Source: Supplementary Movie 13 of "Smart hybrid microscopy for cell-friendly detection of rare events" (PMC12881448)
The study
The authors build a microscope that watches living cells in phase-contrast, a gentle label-free mode. A neural network scores the images live for a chosen mitochondrial event and switches fluorescence on only when the score passes a threshold.

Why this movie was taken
It is one of five example recordings (Movies 12-16) in which the network was trained to find mitochondrial division sites and the constrictions that can precede division. The cells are COS-7 (monkey kidney) stained with TMRE, a dye reporting mitochondrial membrane potential (brighter when potential is higher). Left: phase-contrast (gray), with above-threshold event score overlaid in orange. Right: TMRE fluorescence (magenta), acquired only when triggered; the panel is black and labelled "inactive" otherwise, which does not mean signal is absent. In phase-contrast, the paper identifies tubular organelles as mitochondria; spherical ones can include lipid droplets or lysosomes. Imaging is at 1 frame per second; the clock runs from 0 to 52 s. Widefield, 63x oil objective. Scale bar 10 µm.

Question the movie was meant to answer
When and where does the network flag an event, and what do mitochondrial shape and TMRE signal do around that site while fluorescence is on?

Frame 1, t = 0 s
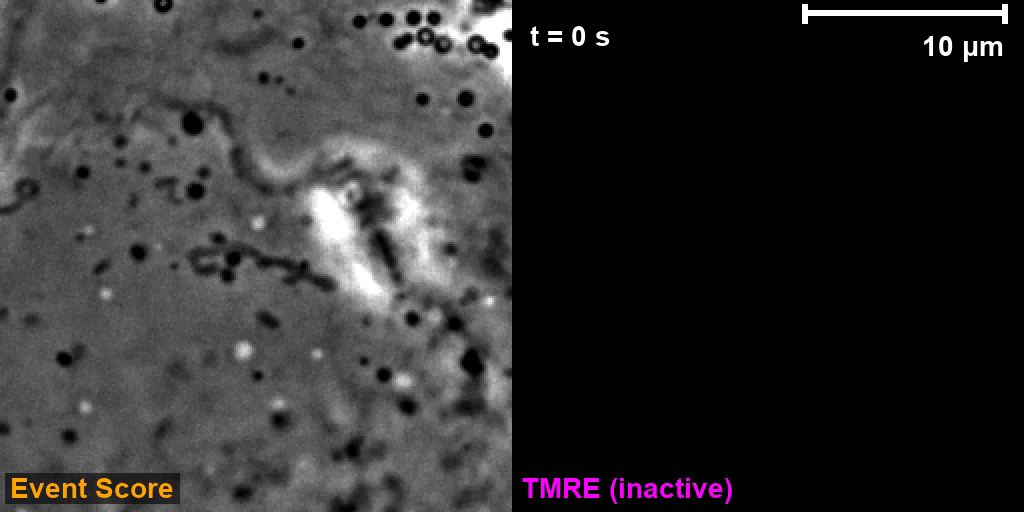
Mitochondria in the thin cytoplasm of a COS-7 cell form a network that is constantly remodelled by transport, fusion and division. In other work, division usually begins where ER and actin narrow a tubule. Drp1, recruited from the cytosol by outer-membrane adaptors, then assembles around the neck and uses GTP hydrolysis to squeeze it further, typically over tens of seconds. Many constrictions relax without dividing, so narrowing alone does not predict scission. Respiration keeps the matrix electrically negative, which draws in cationic TMRE; once fluorescence is on, the dye can show both mitochondrial shape and whether the parts on each side of a neck stay polarized.

At this moment no site is flagged and TMRE is not being recorded, so membrane potential is unknown. The clearest mitochondrion is a tubule about 7 µm from end to end. One end folds back on itself as a hook, and the other half is darker and carries a short side projection. Round granules, probably lipid droplets or lysosomes, lie against it and could mimic beads or necks in phase-contrast. Where the paler, hooked half meets the darker half the tubule kinks and is slightly paler, but one frame cannot show whether that is active narrowing. Nearby, short dark rods lie within a bright-haloed area, probably a thicker or folded part of the cell, where identifying mitochondria is harder. The experiment asks whether a neck tightens, and whether it splits.

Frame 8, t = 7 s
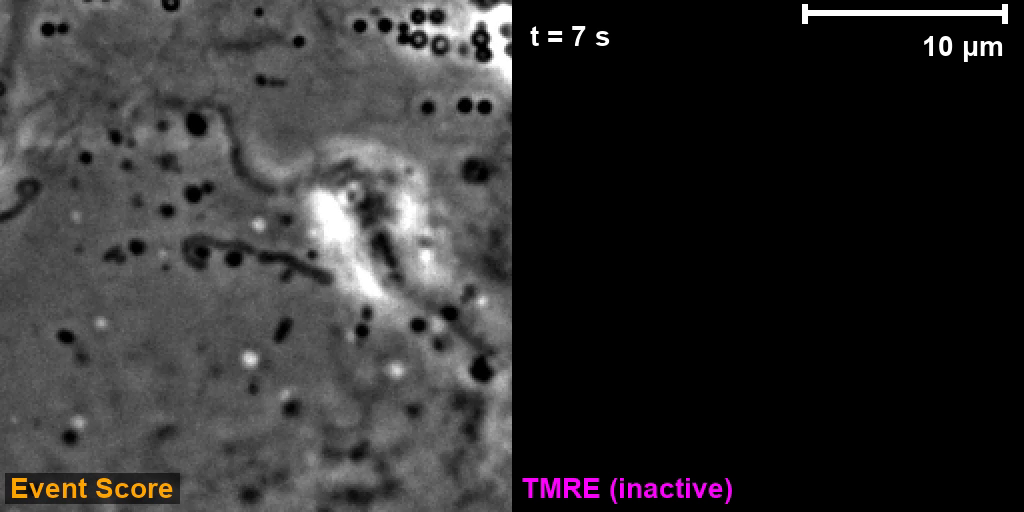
The main mitochondrion is probably beginning to constrict where its hooked half meets its darker half. At the start the junction is nearly as dark as the tubule beside it, but by 3–4 s it pales, and by 6–7 s it keeps only about half of the contrast of the paler half. The two halves stay in line, about 7 µm from end to end, so a continuous tubule with a thinning neck is the simplest reading. Local tilt out of focus, or two mitochondria overlapping end to end, could look similar. ER, actin or Drp1 could be narrowing it, but none is labelled.

Meanwhile the cell transports cargo. Granules shift along the tubule, and the hook closes around one of them. The short side projection persists and could be a bud or an attached vesicle. Near the haloed area a granule travels roughly 2.5 µm in 7 s, a speed typical of motors on microtubules in other cells. A short rod, perhaps a small mitochondrion or two touching granules, turns without splitting.

The network flags nothing. TMRE stays off, so polarization remains unknown.

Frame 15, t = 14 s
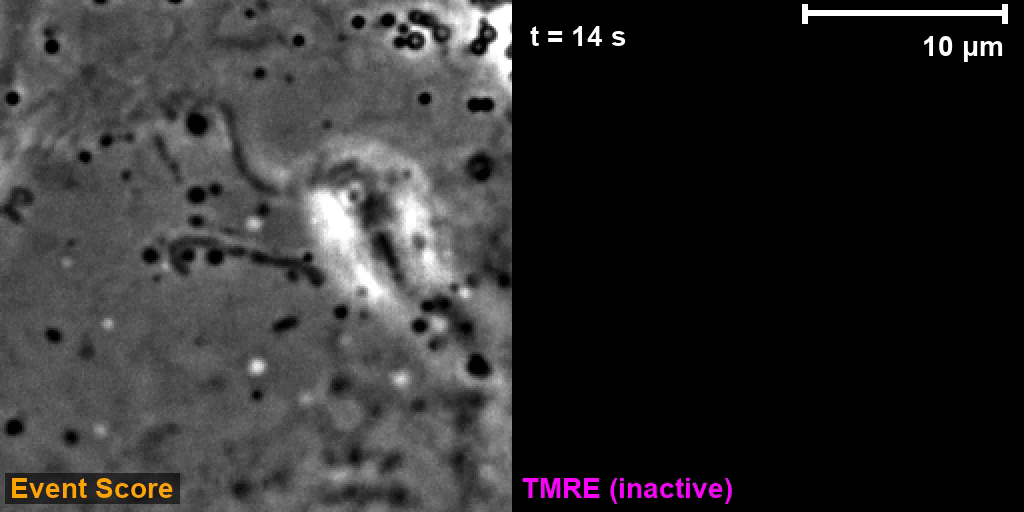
The main mitochondrion keeps its mid-tubule constriction for the whole interval. The neck between the thinner hooked half and the darker, thicker half stays at roughly half of the flanking contrast, fluctuating without closing further, while the tubule shifts about half a micrometre toward its hooked end. Both halves move together and stay aligned, so they may still be joined by a neck too thin to resolve. Pinching by ER, actin or Drp1 could hold it in this state, but so could local thinning, tilt out of focus, or two mitochondria lying end to end. The network flags nothing, and TMRE stays off.

The side projection looks rounder and has moved closer to the darker half's tip, as expected for a separate body lying against the tubule, either a vesicle or a small mitochondrion. The short rod below rotates again without splitting. Closer to the large granule above, a thin wavy strand becomes straighter within seconds, with a slight pinch near its middle, showing that slender tubules, of uncertain identity, are also being remodelled.

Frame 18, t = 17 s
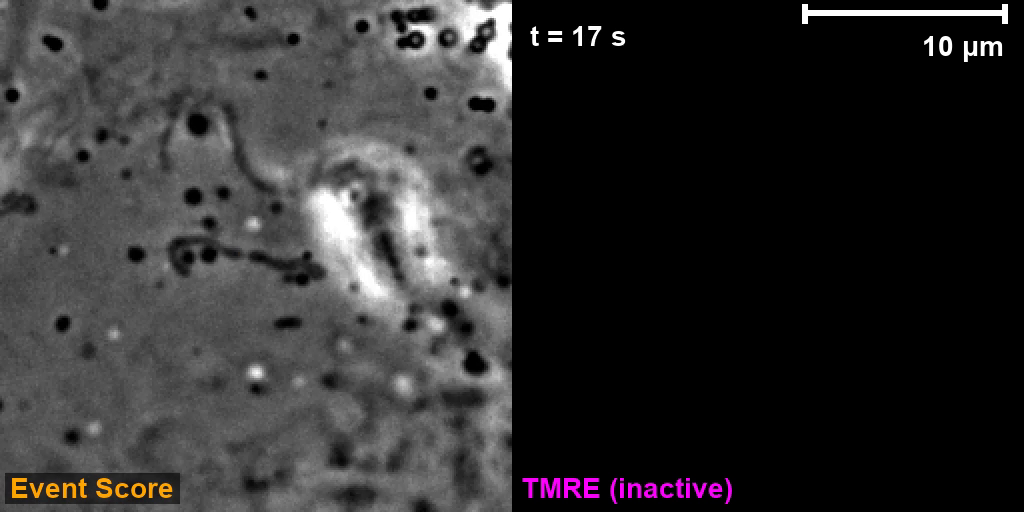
The main mitochondrion's mid-tubule constriction is now tightening. Its neck pales from nearly half of the flanking contrast at 14 s to about a third at 15 s and a quarter at 17 s, and at 16 s the network flags exactly this site. The score is back below threshold by 17 s although the neck is paler than before, so the end of the flag does not mean the constriction relaxed. Both halves stay in line and do not retract from each other, as expected if a thin membrane bridge still joins them; two mitochondria abutting end to end remain possible. Drp1 could be assembling there, but nothing here reports it. TMRE is still off, so polarization and matrix continuity are untested.

A granule travels about 2.5 µm in 3 s and slows as it reaches the darker half near its tip, beside the side projection, probably carried by motors. Lysosomes are recruited late to division sites in other cells (PMC8429648), but this granule docks well away from the neck. Near the large granule, the straightened strand bends again within a second and shows a narrow pale break at 16 s.

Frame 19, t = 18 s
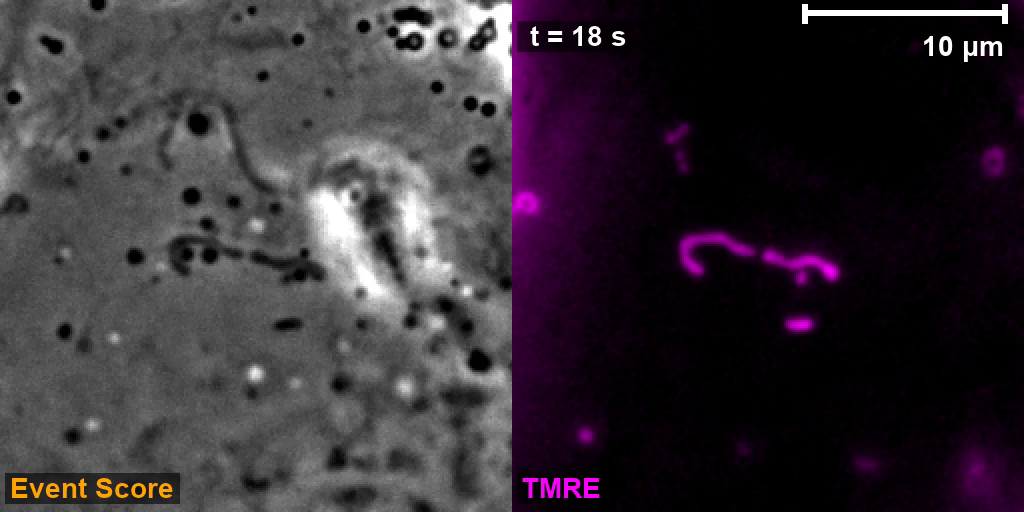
Fluorescence, on for the first time, shows that both halves of the main mitochondrion are respiring well enough to hold membrane potential, the darker half being somewhat brighter. At the flagged site TMRE falls to roughly a quarter of the signal beside it, over about half a micrometre, and the neck has almost vanished in phase-contrast, so the matrix there is very thin or already interrupted. Blur from the two ends could account for the dye that remains. This supports the constriction, but cannot tell scission from a fine bridge, or from two mitochondria end to end. Since the halves remain aligned, a bridge is still plausible.

TMRE also identifies neighbours. The short rod below is a polarized mitochondrion. The granules inside the hook lack signal, consistent with droplets or lysosomes. The side projection carries weak signal, so it is probably a small mitochondrial bud or fragment. Beside the large granule, the strand that straightened and bent again carries faint TMRE in two segments, so it is also mitochondrial. The rods in the haloed area are unlabelled and are not obvious polarized mitochondria.

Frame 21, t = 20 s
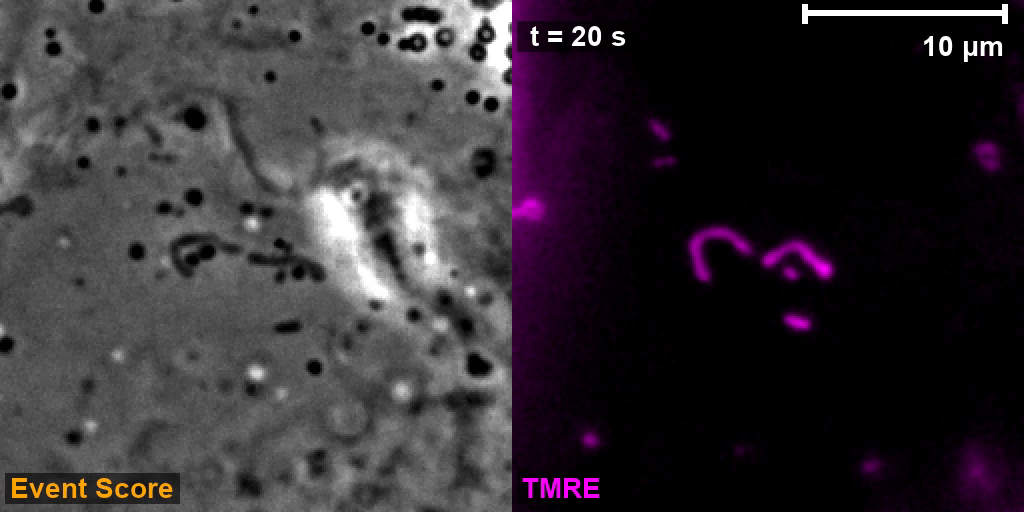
The hooked and darker halves of the main mitochondrion now behave more like two separate organelles, so scission at the flagged site has become more likely. By 19 s the neck is indistinguishable from background in phase-contrast. By 20 s the halves bend sharply: the darker half arches, the hook opens, and their facing ends tip out of line as the TMRE gap widens from about 0.45 to 0.7 µm. Faint dye remains in the gap, perhaps a stretched matrix thread, perhaps only blur from the two ends. Motors or actin probably do the bending. Phase-contrast still shows a straighter darker half, probably because TMRE was exposed slightly later.

Both halves keep their TMRE signal, so neither visibly depolarizes as they separate. The weakly labelled side projection now lies apart beneath the arch, favouring a small fragment over a bud.

Beside the large granule, the faint strand, one bent line in phase-contrast at 18 s, is two rods by 19 s, and the lower one swings nearly crosswise by 20 s. They may have just divided or merely been lying end to end; the network flags neither site.

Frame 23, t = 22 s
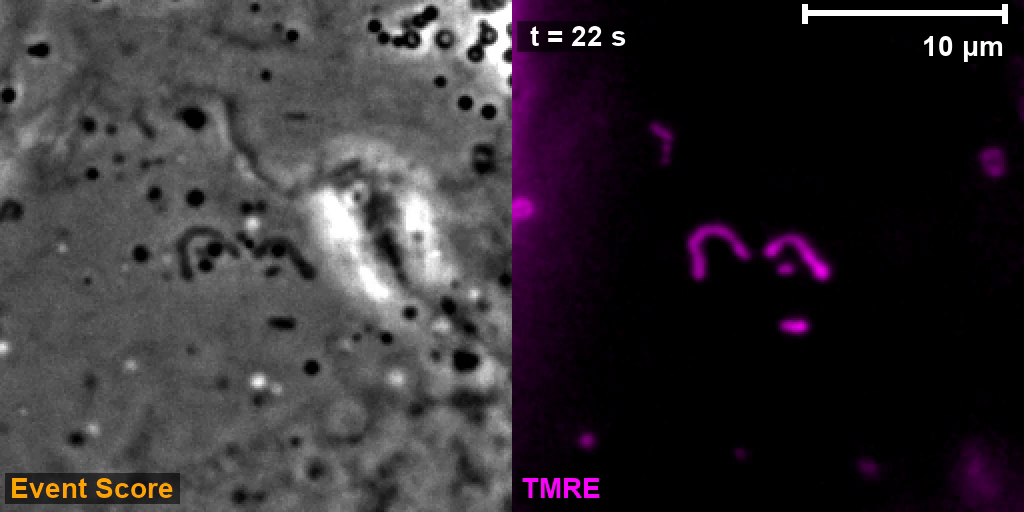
The two halves of the main mitochondrion keep behaving as separate organelles, which modestly strengthens the case for scission. Their facing ends sit about 0.85 µm apart by 22 s, and the faint dye between them drops to near background as the gap widens; they neither rejoin nor recoil. Free-floating pieces held by local contacts or crowded cytoplasm could simply stay nearby, although an unresolved tether or two originally separate mitochondria cannot be excluded. Phase-contrast shows the darker half arched by 21 s, confirming that the TMRE shape was a real bend. An unlabelled granule now lies within that arch, much as others sit in the hook, so organelle contact may help shape the tubule, though this could be overlap.

Both halves and the small fragment under the arch hold their TMRE signal, with no sign of depolarization.

Beside the large granule, the lower faint rod swings upright by 22 s and meets the upper rod's end. This weakens my suggestion that they had just divided: they may be touching, still linked or fusing.

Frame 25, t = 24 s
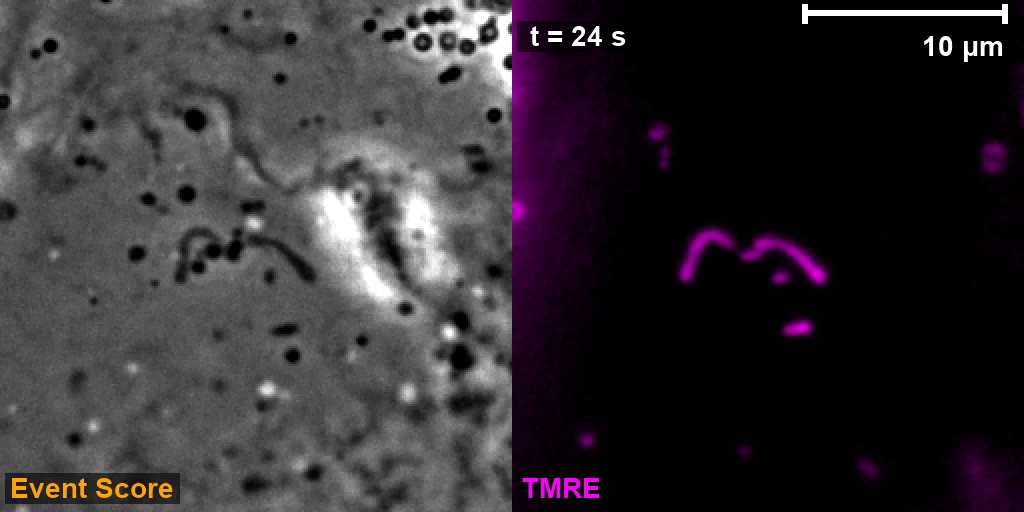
The hooked half's tip reaches across and touches the darker half, so the two halves are in contact again. By 23 s the darker half loses its arch and straightens, about 0.9 µm from the hook with no dye between them. By 24 s a TMRE-positive piece about 1 µm long spans the space and merges with the darker half's near end. The hooked half loses about 14% of its total TMRE as the darker half gains a similar amount, so the piece is most simply the hook's own tip, not an extension of the darker half. Only faint dye links it back to the hook, so it is either stretched out on a thin neck or broken off; overlap with the darker half does not show fusion. Granules crowd the site in phase-contrast, and the network flags nothing.

The granule under the arch leaves as the darker half straightens, consistent with contact or shared motion bending the tubule. TMRE persists in both halves and the small fragment, so remodelling continues without visible depolarization.

Beside the large granule, the upper faint rod becomes a compact spot apart from the lower rod, which argues against stable fusion there.

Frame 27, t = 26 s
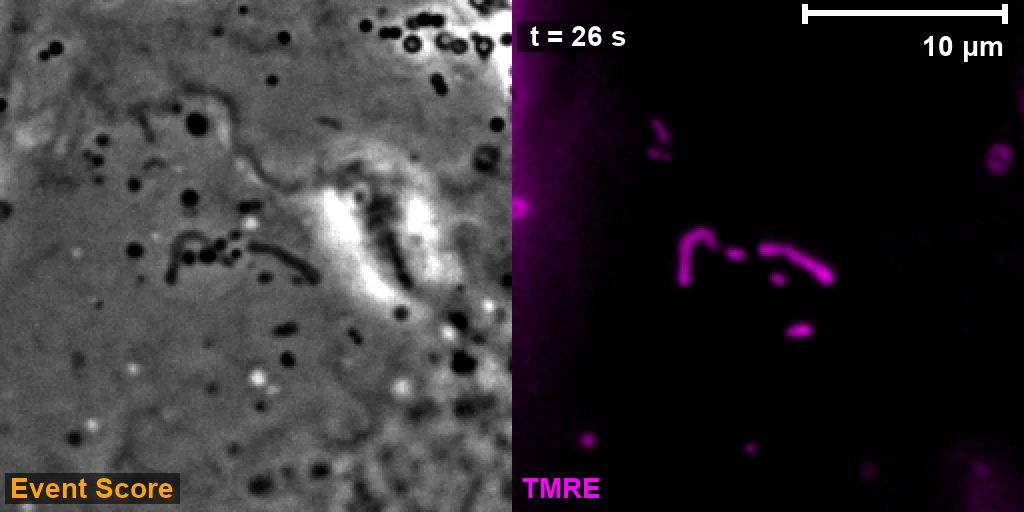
The small piece pulls off the darker half but stays attached to the hooked half, probably as a bead on a thin neck. By 25 s it moves back toward the hook, and by 26 s about 0.7 µm of dye-free space separates it from the darker half, so the contact at 24 s was not a stable fusion. On the hook side the spacing is similar but faint TMRE fills it, more than blur leaves across a gap of that size. The TMRE of hook plus piece adds up to what the hook held at 23 s, supporting the piece as the hook's own tip, now set off by a new constriction. The hook tightens again, and all parts remain polarized. Unlabelled granules line the same gap, which probably hides the neck in phase-contrast and may explain why the network flags nothing.

Beside the large granule, the upper faint mitochondrion lengthens back into a rod while the lower becomes two faint dots matching a small arc in phase-contrast, suggesting bending or tilting more than division.

Beyond the short rod, a TMRE-negative granule looks elongated, then turns, probably two touching vesicles or one tumbling.

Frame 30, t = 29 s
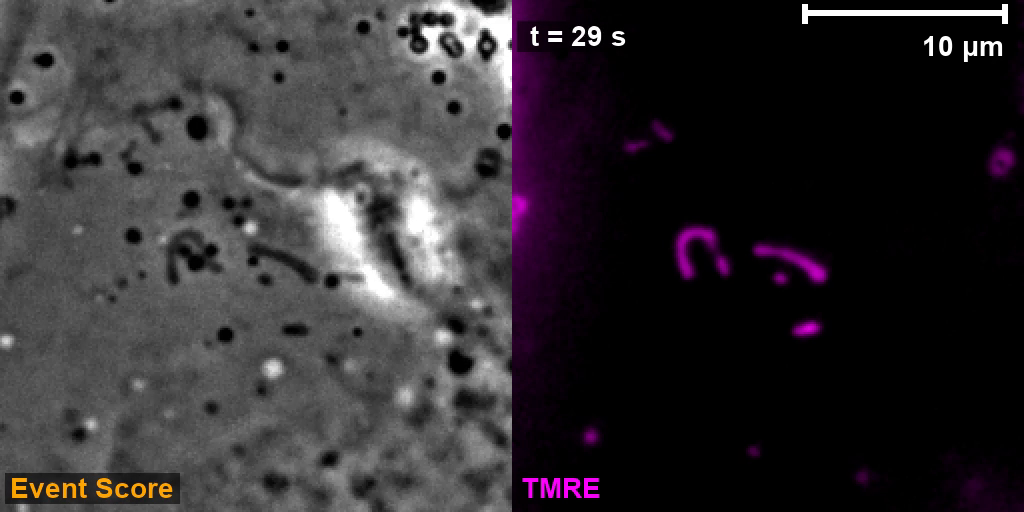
The darker half of the main mitochondrion briefly loses much of its membrane potential. At 27 s its total TMRE falls to about half within one second, along its whole length, and then recovers to about 80% by 29 s. Its shape and sharpness hardly change, and the hooked half, the small piece and the short rod do not dim, so loss of focus or of illumination is unlikely. Such flickers of single mitochondria are known in other cells (PMC3228761). In other cells potential changes spread almost at once between electrically joined mitochondria (PMC3981180), so the hooked half's steady signal argues that the two halves were electrically separate by 27 s. The small fragment beneath the darker half brightens slightly in that frame, perhaps taking up released dye. The cause of the flicker is not shown.

The small piece follows the hooked half, swinging beneath its tip by 28–29 s with faint TMRE still linking them, and completes an inverted U around unlabelled granules. Its gap from the darker half roughly doubles, to about 1.4 µm. A thin strand spanning part of that gap in phase-contrast at 27 s could be aligned granules. The network flags nothing.

Near the large granule, the lower faint mitochondrion becomes a rod again and moves away from the upper one, favouring two separate organelles. A granule speeds up along the halo's edge, covering about 2 µm in the last second as it reaches the darker half's tip.

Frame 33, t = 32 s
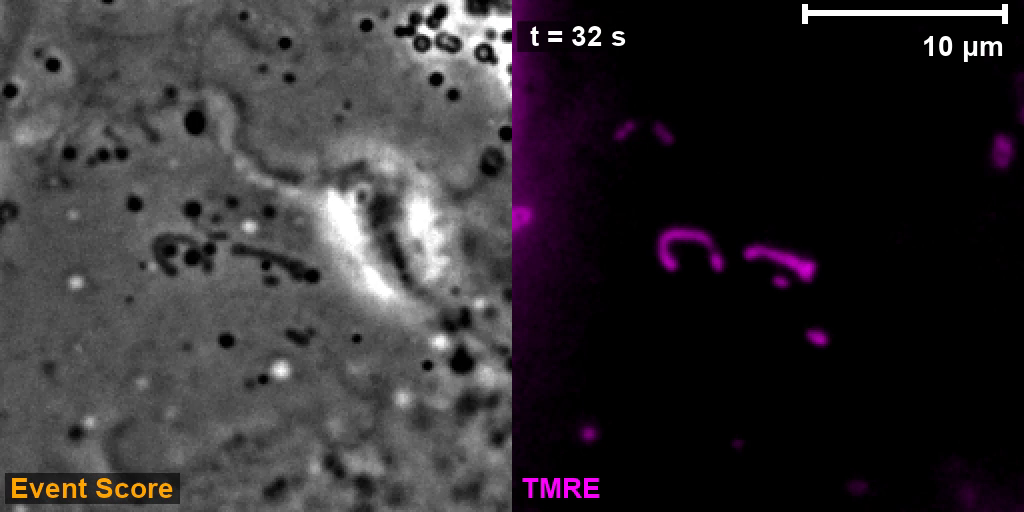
The darker half recovers its membrane potential: its TMRE climbs steadily back to nearly 90% of the level at 26 s by 31–32 s, so the dimming was a passing flicker and not lasting damage. The hooked half and the small piece stay steady throughout, as expected of separate electrical compartments.

The small piece is probably still joined to the hooked half, at a tight constriction near the hook's tip. Faint TMRE links the two in every second of this interval, and the piece stays in line with the tip as the hook shifts and opens around its unlabelled granules, although blur between touching mitochondria could also fill the neck. The neck does not clearly tighten, and the network flags nothing there.

The darker half slides about 0.5 µm the same way, so its TMRE-free gap narrows from about 1.4 to 1.1 µm without reunion. Its far end broadens at 31–32 s, where a granule sits in phase-contrast, perhaps bending or curling against it.

The short rod turns and drifts about 0.6 µm intact. Beside the large granule, the lower faint rod pivots repeatedly while its neighbour hardly turns, further supporting two separate organelles.

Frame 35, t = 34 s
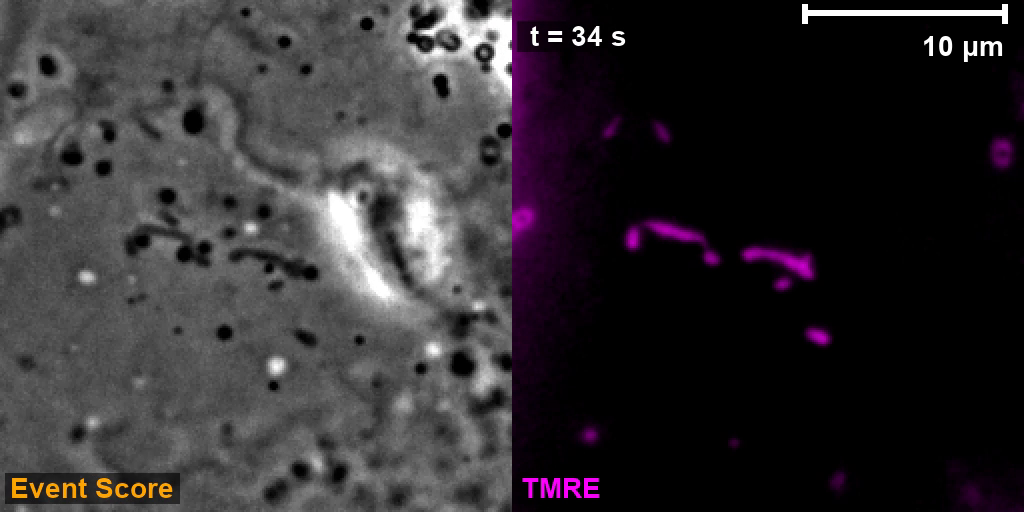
The hooked half of the main mitochondrion is being stretched open and may be developing another constriction, at the former bend. The hook opens by 33 s with its TMRE still continuous. By 34 s most of this half is straight, and its free end lies about 2 µm from its position at 32 s. TMRE falls at the bend to less than half of the signal beside it, leaving a polarized end piece a little over 1 µm long. A speed near 1 µm/s fits motor pulling, and a granule beside that end moves the same way, so shared transport or a contact is plausible.

Thinning within one second more likely reflects stretching or an out-of-focus bend than completed Drp1-driven division. Phase-contrast still suggests a line around the granule there, and the network flags nothing.

At the other end, the small piece stays linked to the straightened half by faint TMRE, even as that half is pulled, while its gap from the darker half stays just over 1 µm. All parts remain polarized. Near the large granule, one faint rod keeps pivoting and drifts away from its neighbour.

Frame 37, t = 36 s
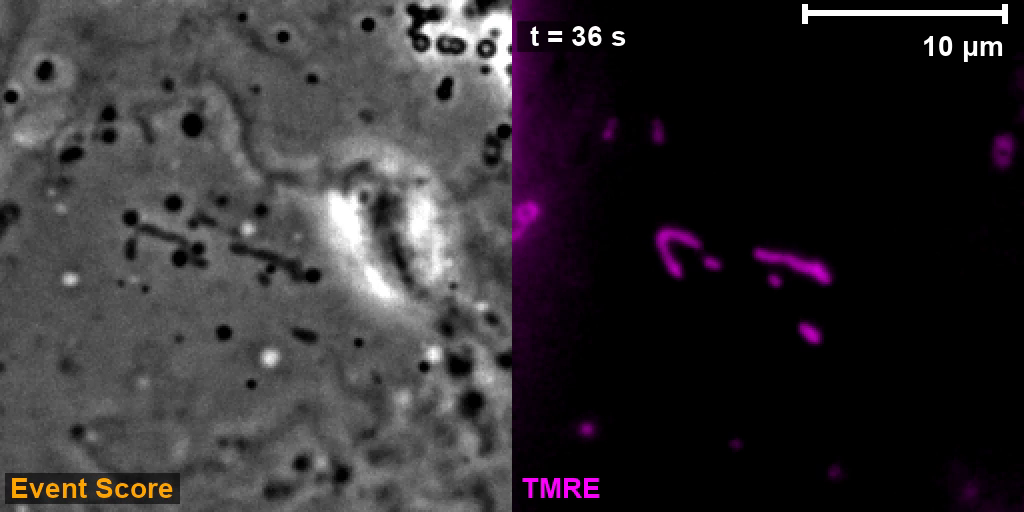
The hooked half of the main mitochondrion folds back on itself without breaking, so the constriction I suggested at its bend was probably a stretched or out-of-focus fold. TMRE fills the break again by 35 s, and by 36 s a continuous, evenly labelled tubule makes a tight V. The end arm lengthens from about 1 to 2 µm while the other arm shortens, as expected if the bend moves along one intact tubule. Phase-contrast still shows a gap and an earlier, more open shape, probably because TMRE was recorded slightly later in this fast fold. A granule formerly within the hook now appears outside the bend, which may have let it close. Motors or actin could drive the folding.

The darker half straightens and moves away, widening its gap from the small piece to about 1.7 µm, which favours independent organelles. The small piece separates slightly from the V's near arm, but faint TMRE still bridges the space, so its neck has stretched without clearly breaking. All remain polarized, and the network flags nothing.

